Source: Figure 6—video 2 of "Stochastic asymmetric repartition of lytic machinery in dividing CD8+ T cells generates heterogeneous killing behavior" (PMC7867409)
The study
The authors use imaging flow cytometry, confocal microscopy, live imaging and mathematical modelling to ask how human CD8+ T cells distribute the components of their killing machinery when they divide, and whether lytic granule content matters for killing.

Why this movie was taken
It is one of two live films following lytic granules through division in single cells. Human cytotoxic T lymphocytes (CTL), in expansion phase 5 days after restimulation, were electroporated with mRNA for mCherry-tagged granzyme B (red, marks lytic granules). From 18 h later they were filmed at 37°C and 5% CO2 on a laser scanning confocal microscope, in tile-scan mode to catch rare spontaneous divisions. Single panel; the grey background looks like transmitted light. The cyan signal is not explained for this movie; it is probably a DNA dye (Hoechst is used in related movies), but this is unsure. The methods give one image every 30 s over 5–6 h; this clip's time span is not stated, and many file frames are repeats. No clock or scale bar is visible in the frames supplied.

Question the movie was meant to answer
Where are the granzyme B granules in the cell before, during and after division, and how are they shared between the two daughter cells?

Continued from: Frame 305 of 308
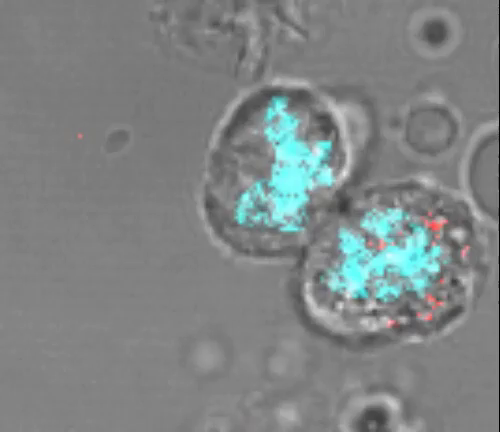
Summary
A cytotoxic T lymphocyte stores its granzymes in granules positioned by microtubules. Mitosis turns that array into a spindle, so each daughter inherits the granules left on its side of the furrow. The 308 file frames hold only 72 distinct images; if these are 30 s apart, as the methods suggest, the clip spans about 36 min.

At the start (frame 1, interphase or earliest mitosis), granzyme B lay beside the nucleus in organelle-rich cytoplasm. The cell rounded and its DNA condensed by frame 39. Chromosomes rearranged repeatedly through prometaphase and drew into a compact band by frame 198. Granules mostly skirted them, probably excluded by the unlabelled spindle, and never spread evenly. Anaphase most likely began at about frame 202, when the band split into two faces that parted through a ring-like stage (frames 206–215); the cell then lengthened, and a furrow was evident by frame 245. A granule cluster at the furrow stretched across the bridge and parted by frame 300, mostly into the organelle-rich daughter, which held all granule signal visible in the slice at frame 305. Both daughters' DNA had broadened by then, suggesting nuclear re-formation.

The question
The movie answers partly. Before division, granules lie to one side of the nucleus (frame 1). During prometaphase they form shifting peripheral groups, mainly in organelle-rich cytoplasm (frames 150, 189). During anaphase most lie behind one chromosome set or near the equator (frames 206–262). Afterwards, one daughter holds nearly all visible granzyme B: its sister has only about 4% of the signal over frames 283–305. Sharing was therefore visibly unequal in this cell, and no dedicated segregation mechanism was seen; granule position relative to the furrow could explain it. The poorer daughter is probably not empty, because a punctum near its pole recurs from anaphase into cytokinesis. One optical slice cannot measure the total stock, and one division cannot show how often this happens or whether the bias is random.

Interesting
The refractile organelles segregated with the granzyme B: the granule-rich daughter also has more textured cytoplasm (frame 305). The asymmetry may involve general cytoplasmic partitioning rather than granules alone. Moderately sure, as focus affects texture. Volumetric imaging with mitochondrial and lysosomal markers would test it.

The final share was settled late. At frame 262 more than a third of the visible granule signal still lay level with the furrow, and nearly all of it had gone to one side by about frame 275, roughly 1.5 min at the stated interval. In the companion film of an even division, a granule cluster also sits at the equator during anaphase, so the last step of furrow closure could add chance to the outcome. Fairly sure of the timing, less of the cause. Following granules and the contractile ring in 3D through many divisions would test it.

Chromosome rearrangement looked laborious but was probably not slow. From separate clumps (frame 39) to anaphase (about frame 202) takes about 19 min at 30 s per image, about as long as in the companion division, and no longer than the roughly 30 min from nuclear envelope breakdown to anaphase in several human cell lines (PMC11906157). An outlying chromosome group was still visible one image before anaphase, so either it joined very late or the slice hid its alignment. Fairly sure there was no gross delay, provided the interval holds; less sure about the late group. Timestamps with labelled kinetochores in 3D would settle both.

